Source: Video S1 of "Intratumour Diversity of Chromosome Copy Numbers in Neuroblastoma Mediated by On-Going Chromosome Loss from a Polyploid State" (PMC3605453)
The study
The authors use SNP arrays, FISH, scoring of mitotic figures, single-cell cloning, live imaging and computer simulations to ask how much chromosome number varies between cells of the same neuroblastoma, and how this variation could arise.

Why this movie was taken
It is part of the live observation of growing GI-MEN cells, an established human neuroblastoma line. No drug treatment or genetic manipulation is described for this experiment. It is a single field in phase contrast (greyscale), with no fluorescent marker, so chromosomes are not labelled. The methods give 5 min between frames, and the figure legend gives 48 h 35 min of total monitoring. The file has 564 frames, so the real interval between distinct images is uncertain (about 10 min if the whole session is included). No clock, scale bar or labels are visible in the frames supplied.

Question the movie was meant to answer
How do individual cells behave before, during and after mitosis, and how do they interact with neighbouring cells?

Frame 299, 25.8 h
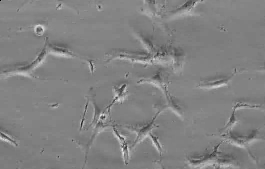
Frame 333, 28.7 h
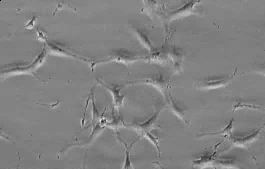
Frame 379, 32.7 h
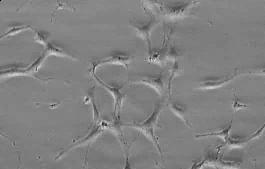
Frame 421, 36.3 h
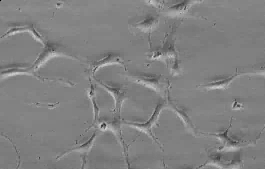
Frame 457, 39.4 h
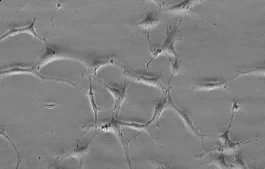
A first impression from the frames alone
Two lobes become one visible cell: failed cytokinesis, or sisters still joined about 19 h later. Seen: this cell has two clear lobes at 24.7 to 25.0 h but is one irregular mass from about 25.2 h, and only one triangular, later star-shaped, cell can be followed to the end. From about 28 h its base is joined by broad, then paired, strands to a dark thickening in the group below. The strands narrow to one stalk that parts at about 43.8 h. Inference: either the furrow regressed, giving a binucleate and possibly tetraploid cell, or the lower lobe became the dark thickening and the link parted very late. A third reading is that the lower daughter joined the group early and the stalk is ordinary re-contact. The first two bear directly on how chromosome number could change.

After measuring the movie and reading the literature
Dividing cancer cell splits, then merges back
One of eleven dividing neuroblastoma cells in this film pinches into two lobes and about half an hour later looks like a single cell again, staying that way for about a day; it is the very cell the authors published as their example of failed cell division.

The test that would settle this, a nuclear, membrane or midbody label, cannot be run on this movie. Two nuclei, a doubled chromosome number and the cause of any failure are therefore untested.

What is seen is real. The cell is two-lobed with a thin neck at frames 288-291; the lobes converge from 293 and form one spreading body by 297-301. Through frame 345 nothing cell-like is seen to leave. A single star-shaped cell lies free at the end, about 24 h after mitosis.

I reviewed 11 divisions. This is the only one (1 of 11) that ends as one visible cell. Six clearly give two bodies, one probably does, and three are lost in crowded clusters. One control speaks against a quick verdict: in the central division the sisters also draw together into an apparent single mass at frames 21-25, then show two bodies at 27-33. The cell in question also has two dark parts at 308-320 and two legs later. Failed cytokinesis remains the best reading because no second body reappears for a day, but I put it at about 75%, with stacked sisters at about 15%.

The idea that the sisters stayed joined for 19 hours loses its main support. The refractile body at the junction was a separate rod before mitosis that rounded up and moved down by frame 285, before the furrow. The grey thickening appears where a daughter of another cell moved up. The paired strands grow from the already merged body from about frames 311-319 and part at about 503-509, most simply contact and retraction.

No frames are duplicated, so the interval is about 5.2 min. Compression refreshes fall near the start and end of the event, but the merging happens between them and there is no drift. Automatic segmentation, tracking and width measures were not usable; the case rests on viewing frames.

The paper already reports this. Figure 1C follows this cell, with panels matching the movie, and calls it failed cytokinesis followed for 24 h. The text gives 6% failure among 52 divisions and no cell fusion. Similar merging of two daughters is described in tumour spheroids (PMC5438690). The re-check adds only the origin of the dark junction bodies.

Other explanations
1) Two sisters stacked or side by side and read as one cell: about 0.15. For: the central division merges visually and re-resolves, two dark parts, two legs. Against: one compact star, free of the lower group, after f509. 2) Second daughter left or was lost in the lower group: about 0.06. Against: nothing cell-like seen leaving at f284-345; the strands overlap the group later, so a very thin path is not excluded. 3) Sisters joined until about 43.8 h, the lower one being the dark body at the junction: about 0.03. Against: both dark bodies have other visible origins and the strands form after the lobes merged. 4) Compression, drift or spliced frames: about 0.01; periodic refreshes exist near the event, but the change is gradual and there is no whole-pixel drift.

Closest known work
Nearest: PMC3605453 (source; opened): same cell, same reading, so nothing is new in the main claim. PMC5438690 (opened): in tumour spheroids two daughters move, the axis rotates and one round cell results within about 1 h; same kind of event, other cells, 3D culture. PMC8465547 (opened): cytokinesis failure in neuroblastoma cells, but induced by CSB depletion. Abstracts only: PMC6702736 (furrow regression, binucleation and cytofission in detached fibroblasts), PMC9287415 and PMC3343085 (cytokinesis failure with BRAF or telomere dysfunction). Left over as an addition: only where the dark junction bodies came from in this movie.

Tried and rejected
Duplicate-frame idea rejected. Drift rejected. Contrast segmentation merged neighbouring cells. Tracking of the small body jumped to the main cell and lobe width profiles were uninformative. Projected area as a sign of ploidy was tried (merged cell about 370-440 pixels, round mitotic cell 200-314) and dropped, since halos and spreading dominate it. Lower lobe as source of the dark thickening rejected. My first version counted only two control divisions; extending to 10 brought in one counter-example of temporary merging and three unresolved cases, so the probability was lowered from 0.85 to 0.75.

